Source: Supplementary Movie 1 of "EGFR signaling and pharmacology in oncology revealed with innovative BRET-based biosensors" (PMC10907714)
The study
The authors build live-cell BRET biosensors for receptor tyrosine kinase signalling, using EGFR as the model, and test them with ligands, receptor mutants and kinase inhibitors, by plate reader and microscope.

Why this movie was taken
It tests the sensor by imaging. HEK293-SL cells express untagged wild-type EGFR, the SH2 domain of Grb2 fused to luciferase (RlucII, energy donor) and GFP anchored at the plasma membrane (rGFP-CAAX, acceptor). BRET rises when donor and acceptor come close. Colour is the acceptor/donor photon ratio per pixel, from blue (0.1) to red (1.0); it is not the amount of either protein. Left panel, "EGF": cells given EGF (10 nM in the methods). Right panel, "EGF -> Gefitinib": different cells, given EGF first and then gefitinib, an EGFR kinase inhibitor (1 µM; after 1 h of EGF in the matching figure). No clock is printed; playback is stated as 1 s for 300 s of real time. The exact frames of drug addition are not stated. Scale bars 20 µm.

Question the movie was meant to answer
Does the BRET level at the plasma membrane change over time after each treatment, and if so how and where?

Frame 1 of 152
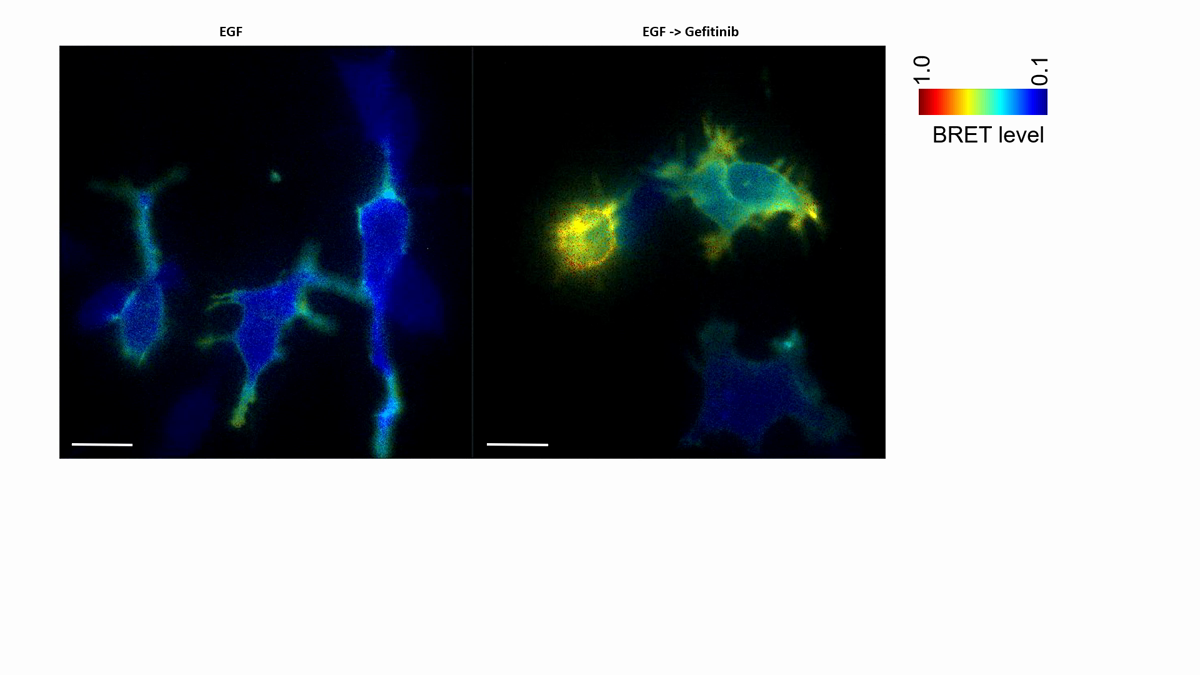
These HEK293-SL cells carry a split reporter of EGFR activation: the Grb2 SH2 domain, fused to the RlucII donor, is free in the cytoplasm, while the rGFP-CAAX acceptor is held in the plasma membrane. EGF normally drives EGFR to dimerise and phosphorylate its own tail tyrosines. The SH2 domain docks on those phosphotyrosines, bringing donor to the membrane and raising BRET there. Gefitinib blocks the kinase's ATP site, so phosphatases should then strip the tail and free the SH2 domain. The movie tests both directions.

In the EGF cells, most SH2 probes appear unrecruited: cell bodies sit near the bottom of the scale, with a modest rise along the edges and in the thin processes. This looks like a state before or very early in the response, with the edge signal probably coming from chance encounters plus some basal receptor activity. Processes also hold much membrane around little cytoplasm, which favours a higher ratio. Uniformly low cells may lack acceptor.

The cells destined for gefitinib differ widely: a rounded cell and its neighbour's protrusions are already high, while another cell is low. Unequal donor and acceptor expression or EGFR activity could explain this, and EGF may or may not already be present, so each cell must be judged against itself.

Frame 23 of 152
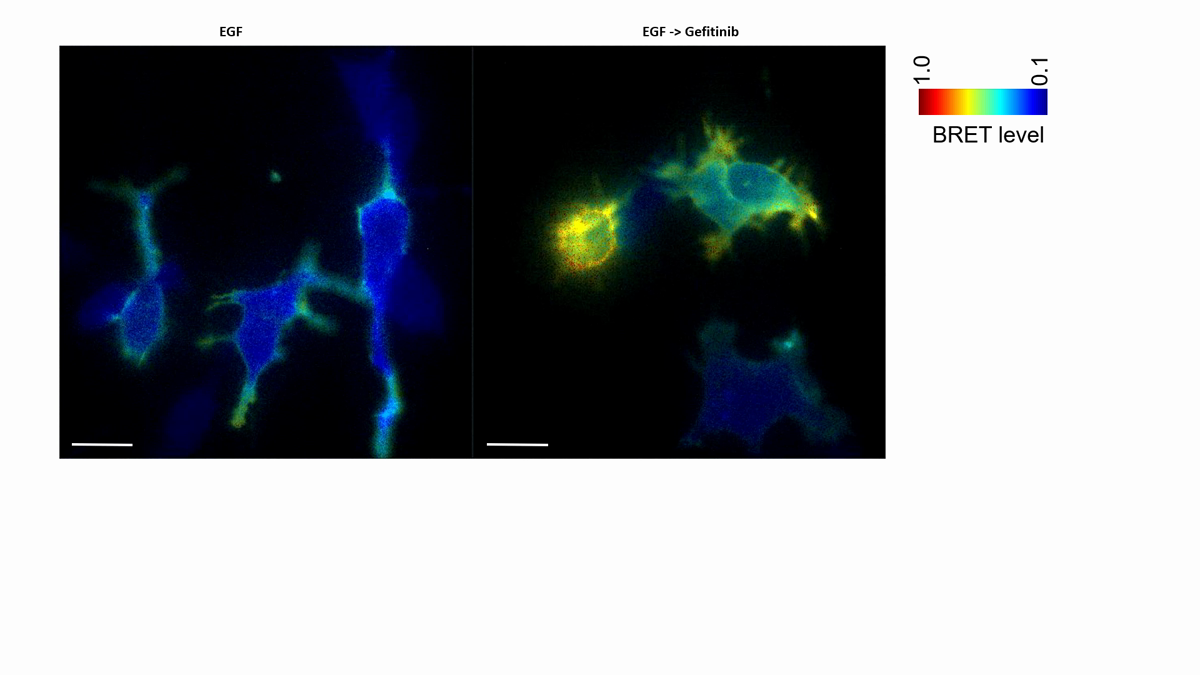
Nothing about EGFR activity can be read from this interval, because no new view of the cells arrives. Both panels hold a single acquired image throughout, with even the finest protrusions identical, so the constant BRET is one starting state shown repeatedly rather than a steady state that was followed over time.

That state is still informative. In the EGF cells, Grb2 SH2 probe is largely unrecruited, at roughly 0.2 over the bodies, with slightly more signal along the edges and nearly 0.4 in the processes. The rounded cell of the other population sits at about 0.6, and its neighbour's protrusions are similar, while the lower cell's body is near 0.2.

In EGF-stimulated A431 cells, EGFR tyrosine phosphorylation peaks within about two minutes, and live-cell recruitment of SH2 domains generally lags behind it (PMC4841779). The low ratio in the EGF cells fits cells before or very early in such a response. The high cells in the other group would fit prior EGF, though expression differences remain possible, so these values serve best as each cell's own baseline.

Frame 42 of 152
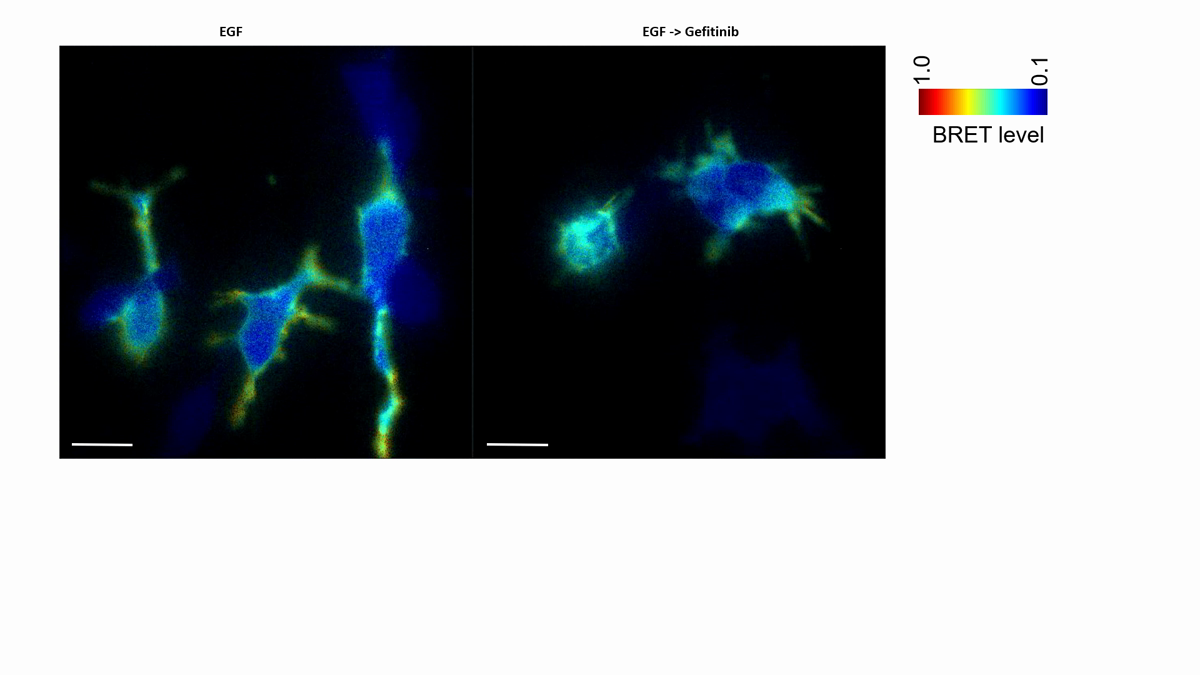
Both drugs now appear to be acting. After two further live views in which most cells barely change, the populations switch in opposite directions between one acquired image and the next. In the EGF cells, BRET rises along the edges from about 0.3 to 0.4 or more and in the thin processes, and less over the bodies, from about 0.2 to 0.3. This is the pattern expected if EGFR has phosphorylated its tail and cytoplasmic Grb2 SH2 probes are docking at the plasma membrane. Dim neighbours stay low, probably lacking acceptor.

In the gefitinib cells, the rounded cell falls from about 0.6 to 0.4 and its neighbour's body drops near the bottom, while that neighbour's protrusions keep more of their starting signal. The fall implies that recruitment was already present. With the kinase blocked, phosphatases probably outpace rephosphorylation and SH2 probes dissociate; receptor endocytosis could also lower BRET, but fits such an abrupt drop less well.

The low cell is a poorer witness. Its edge lobes were already fading during the baseline views, before the common step, and they vanish at the step as its outline blurs. Slow drift in focus or cell shape may therefore contribute there.

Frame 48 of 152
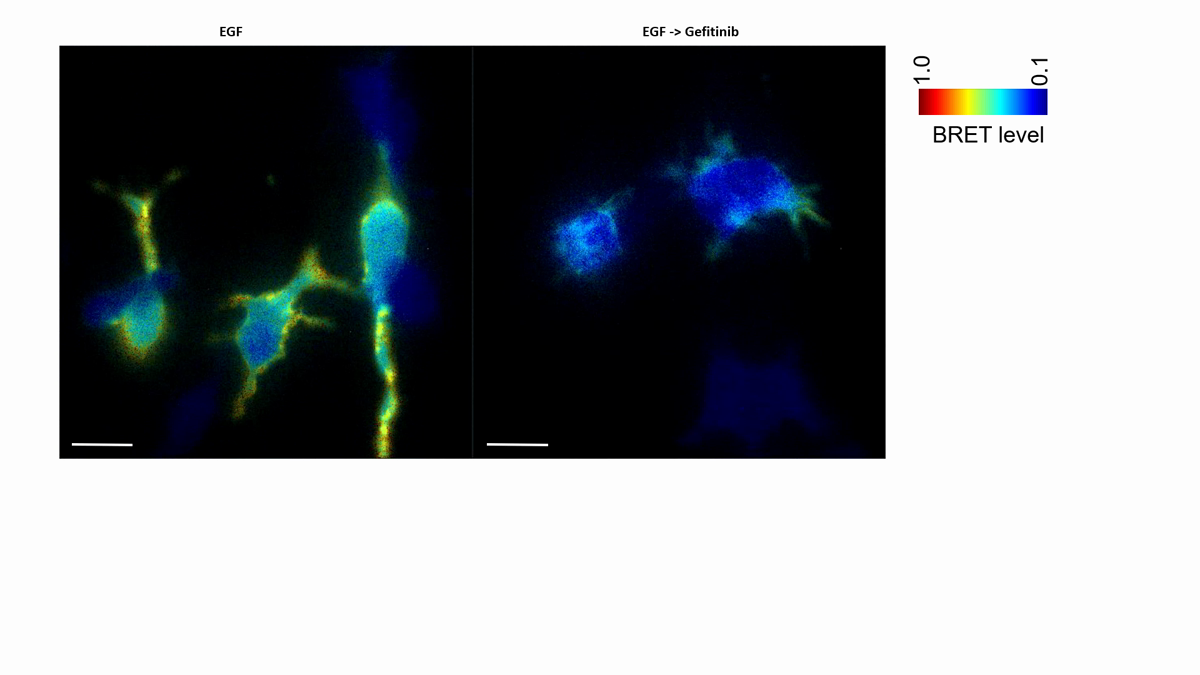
EGFR activation is still building in the EGF cells, with Grb2 SH2 probes continuing to accumulate at the plasma membrane. BRET climbs further along the cell edges and thick processes, and now clearly over the bodies too, most strikingly in the elongated cell. The body rise probably comes from membrane above and below the imaged plane rather than BRET in the cytosol, since the acceptor is membrane-anchored. In the branched cell, one rounded zone of the body stays low, perhaps the nuclear region, where unbound donor would dilute the ratio. Neighbours without visible edge signal remain low, as cells lacking acceptor should.

In the gefitinib cells, recruitment keeps collapsing: the rounded cell drops to near the bottom of the scale, and its neighbour's protrusions weaken but stay above its body. The loss continuing past the first drop fits progressive dephosphorylation and SH2 release once the kinase is blocked. The residual protrusion signal may reflect their high membrane-to-cytoplasm ratio rather than surviving EGFR activity.

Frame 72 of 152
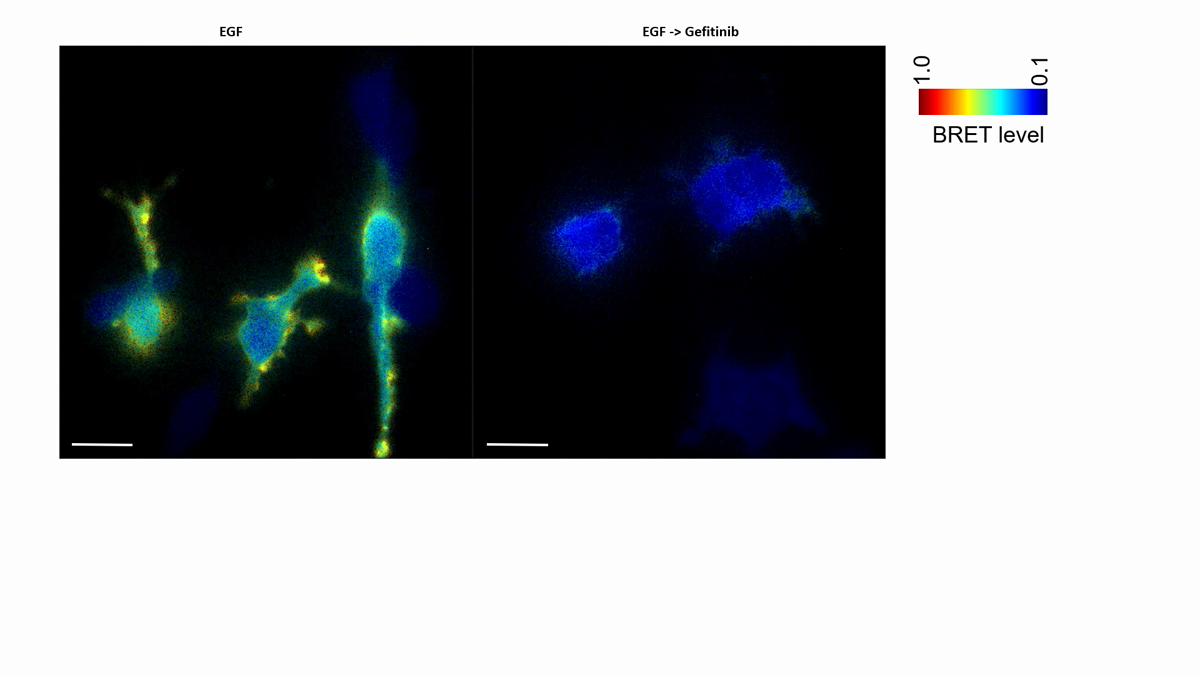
EGFR activation in the EGF cells reaches a plateau early in this interval and then becomes patchy, as recruited Grb2 SH2 probe is held on membrane that is remodelling. The elongated and branched cells' bodies level off near 0.4, then slip slightly, while the left-hand cell's body still creeps upward, so cells are not in step. Edges stay high, but the elongated cell's long process falls from about 0.6 to 0.54 as it thins and takes on high-BRET bumps.

The branched cell is also withdrawing contact. The broad process that joined it to the elongated cell thins to a faint strand, and a curved, very high-BRET patch forms where that process leaves its tip; other side processes become shorter and blunter. EGF is known to drive actin ruffling through PI3K and Rac, so the patch may be a ruffle, or membrane gathered by retraction. Clustered active receptors could look similar.

In the gefitinib cells, SH2 release finishes in a slower tail: both bodies settle near the bottom, and the neighbour's protrusions dim and blunt. Some of their earlier residual signal was therefore probably surviving recruitment, not geometry alone, though their changing shape contributes.

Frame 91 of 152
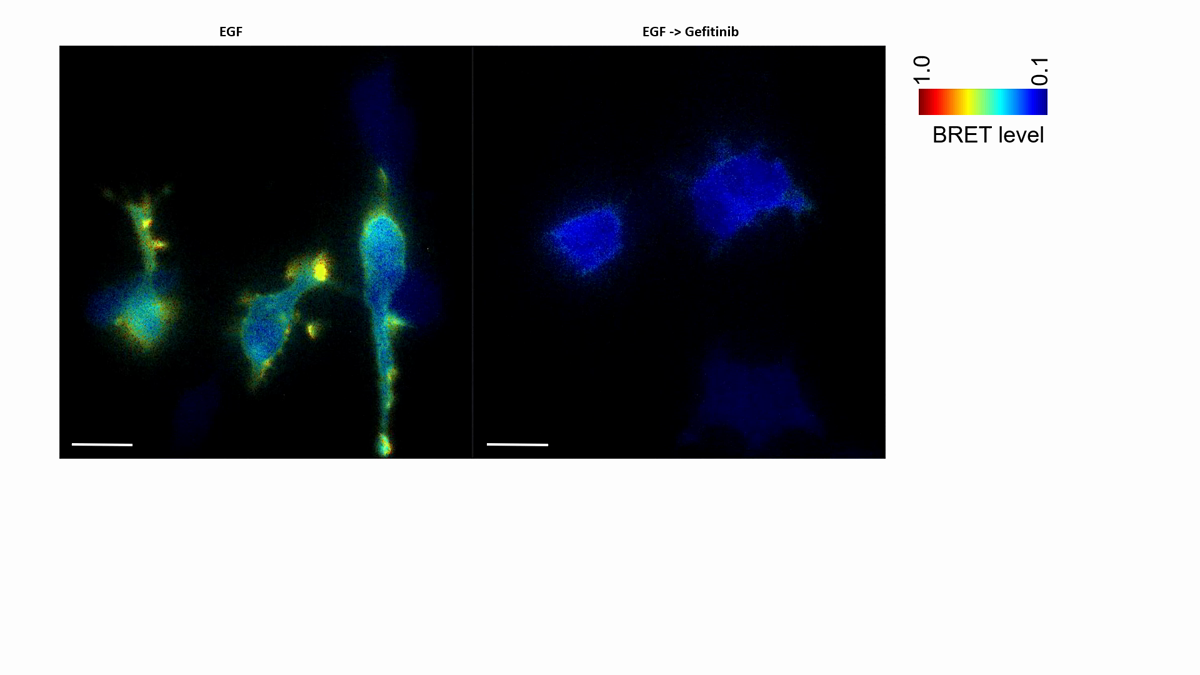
In the EGF cells, receptor signalling is sustained and only slightly eased, while recruited Grb2 SH2 probe concentrates in remodelling membrane. The decline is local: the elongated cell's mid-body falls from about 0.38 to 0.34 while its upper end holds, the branched cell changes by only a few hundredths, and the left-hand cell's body holds its level. All remain well above their starting ratios. A patchy loss could come from active EGFR being internalised, carrying bound probe away from the acceptor, from phosphatases gaining ground, or from changing cell thickness.

The branched cell gathers its curved tip patch into a compact, very high-BRET mass, retracts its lower process by roughly 4 µm, and leaves one side process apparently detached, though a thin neck could lie out of focus. The left-hand cell extends a new high-BRET spur from its process, and the elongated cell puts out another near the base of its long process. This fits continuing ruffling or folding, without excluding receptor clustering.

The gefitinib cells stay near the bottom of the scale, with no rebound, so kinase block is holding. The formerly rounded cell becomes more angular without clearly spreading or regaining BRET.

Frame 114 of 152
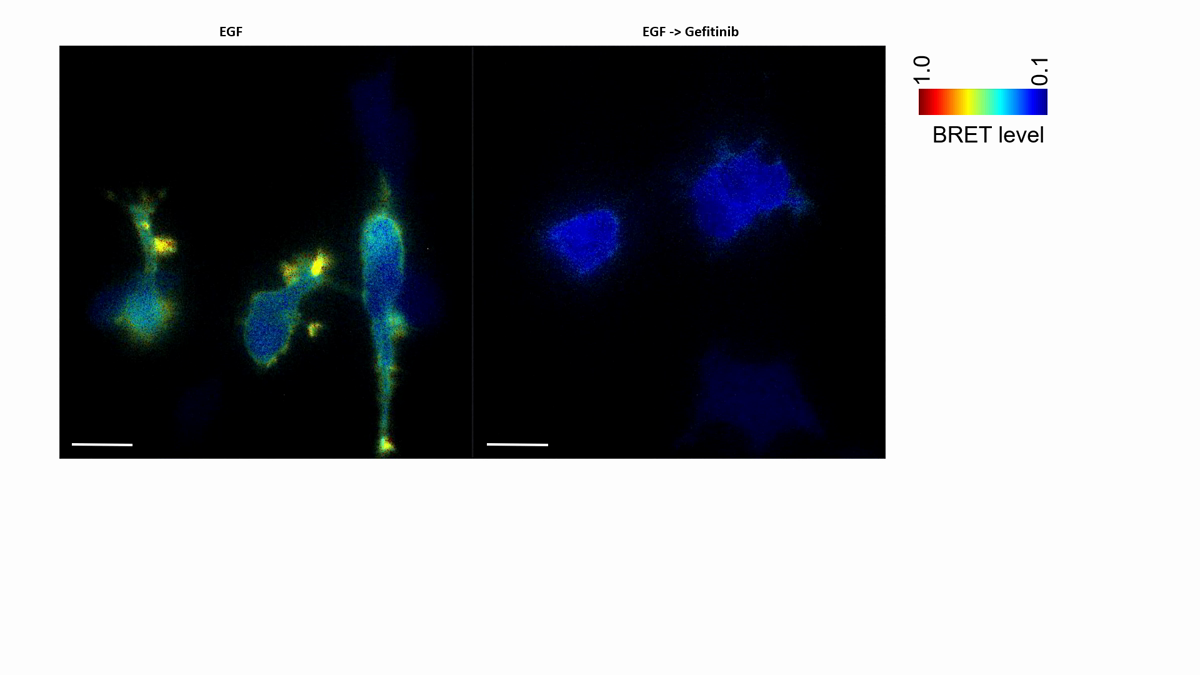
EGFR signalling in the EGF cells continues its slow decline, now at the edges as well as over the bodies, while recruited Grb2 SH2 probe persists in a few membrane-rich masses. The elongated cell's mid-body falls from about 0.34 to 0.30 with little change in outline, which fits probe release or receptor internalisation, although thickness is not measured. The branched cell shows a similar modest loss over its body and along its rim as its lower end retracts further and its outline rounds and smooths. Rounding would put more cytoplasm and unbound donor under each pixel, so part of that loss may be geometric. Both cells stay above their starting level.

Membrane remodelling is local and still active. The left-hand cell's spur grows into a compact, high-BRET mass, the branched cell develops a second high-BRET mass on the other side of its tip, and the elongated cell's process loses most of its bumps while the spur at its base broadens. The apparently detached piece narrows to a small crescent and keeps its high ratio. Folding or receptor clustering remains possible.

The gefitinib cells remain low despite slight edge changes, so there is still no sign of the kinase escaping inhibition.

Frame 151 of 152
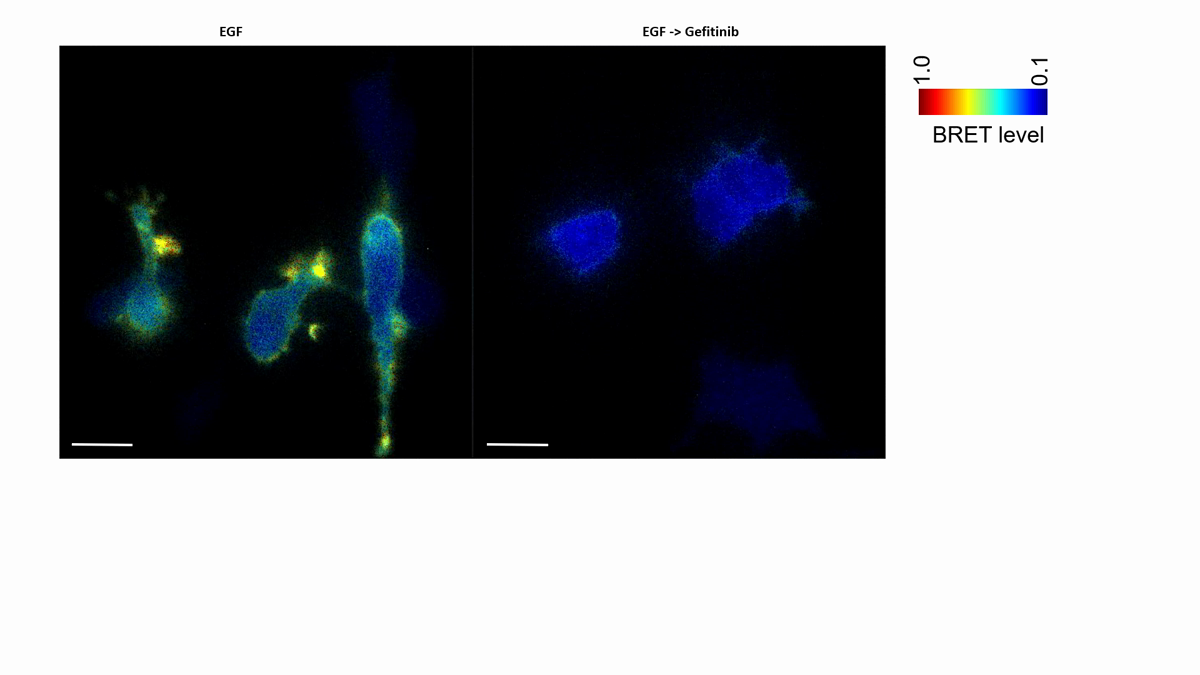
EGFR signalling in the EGF cells is winding down slowly without switching off: cell bodies lose a little more BRET, while the membrane still holds recruited Grb2 SH2 probe. The left-hand cell's body falls most, from about 0.43 to 0.39, and the elongated cell's mid-body slips below 0.3 while its rim and rounded upper end stay higher. That pattern fits fewer bound probes overall, through dephosphorylation or receptor internalisation, with the remainder easiest to detect where membrane outweighs unbound donor. This ratio alone cannot separate the two routes.

Membrane remodelling is modest in the little that is newly seen. The mass at the tip of the elongated cell's process shrinks, while the detached-looking crescent, the branched cell's tip masses and the left-hand cell's spur all persist. Only two new images arrive, early on, and the last is then held to the end, so the final stillness is no evidence for a plateau.

The gefitinib cells remain near the bottom of the scale, with only faint edge signal. Across the movie, EGF therefore raised membrane BRET lastingly but unevenly, whereas gefitinib reversed recruitment without visible recovery.

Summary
EGFR dimerises on binding EGF and phosphorylates its own tail. The Grb2 SH2-RlucII probe then docks there, close to rGFP-CAAX in the plasma membrane, and BRET rises. When gefitinib blocks the kinase, phosphatases should clear the tail and release the probe. Each acquired image is held for about six frames, the first until frame 29 and the last from frame 127. Real time cannot be fixed without the frame rate; at an assumed 30 frames per second, one image would stand for about a minute.

The baseline is therefore three images (frames 1, 30 and 36). EGF cells were mostly low and two gefitinib-group cells were already high; only the low gefitinib-group cell was fading. At frame 42 both groups changed together. EGF-cell bodies went from about 0.2 to 0.3, were near 0.4 by frame 48 and levelled off around frames 54 to 60, with edges near 0.5 and processes near 0.6. By frame 151 they had eased but kept roughly 55 to 65% of their gain; edges eased too, while compact masses stayed near 0.6.

The rounded gefitinib cell fell from about 0.63 to 0.43 (frame 42), 0.28 (48) and 0.24 (54), then stayed near 0.2. About nine-tenths of the loss took three images, far faster and more complete than the decline under EGF alone.

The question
Yes, membrane BRET changes after both treatments, in opposite directions. EGF raises it, most at edges and processes (frame 36 versus 42 and 54); it then declines partially, over bodies and edges, without returning to baseline (91 to 127). Gefitinib lowers it across bodies, edges and protrusions, with protrusions fading last (36, 42, 48, 72), without recovery.

The movie answers direction and location clearly, but timing and mechanism only partly. Drug-addition frames are unmarked, only a few cells respond, and there is no vehicle, time-matched EGF-only or probe-mutant control. Focus and shape changes also affect the ratio, and dephosphorylation cannot be separated from receptor internalisation.

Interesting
1. EGF cells form compact, very high-BRET masses on processes (frames 54 to 151), one apparently detached. The first forms where the branched cell's process to its neighbour thins to a strand, so retraction may gather membrane there; ruffles or clustered active receptors are alternatives. The masses are clear; their cause is uncertain. Test with a membrane dye, labelled EGFR, a constitutive membrane BRET pair, and PI3K or Rac inhibitors.

2. After gefitinib, edges (about 0.22) and protrusions (about 0.24, frame 127) are lower than edges (about 0.3) and processes (about 0.36) of EGF cells at baseline. Unstimulated cells may have basal EGFR activity, plausible with introduced receptor. Confidence is low, since these are different cells with different shapes. Test gefitinib without EGF, and a phosphotyrosine-binding-dead SH2 probe.

3. After gefitinib, the neighbour's protrusions lag behind its body even relative to their own baselines: one image after the step they keep about 60 to 80% of the signal that will be lost, against about a quarter over the body. Dephosphorylation may be slower there. However, where bound probe makes up most of the donor, the ratio responds weakly to its first losses, and low body values lie at the display floor, so geometry and scaling could produce the lag. The order is clear, the cause is not. Test with raw donor and acceptor counts, faster imaging and phosphatase inhibition.

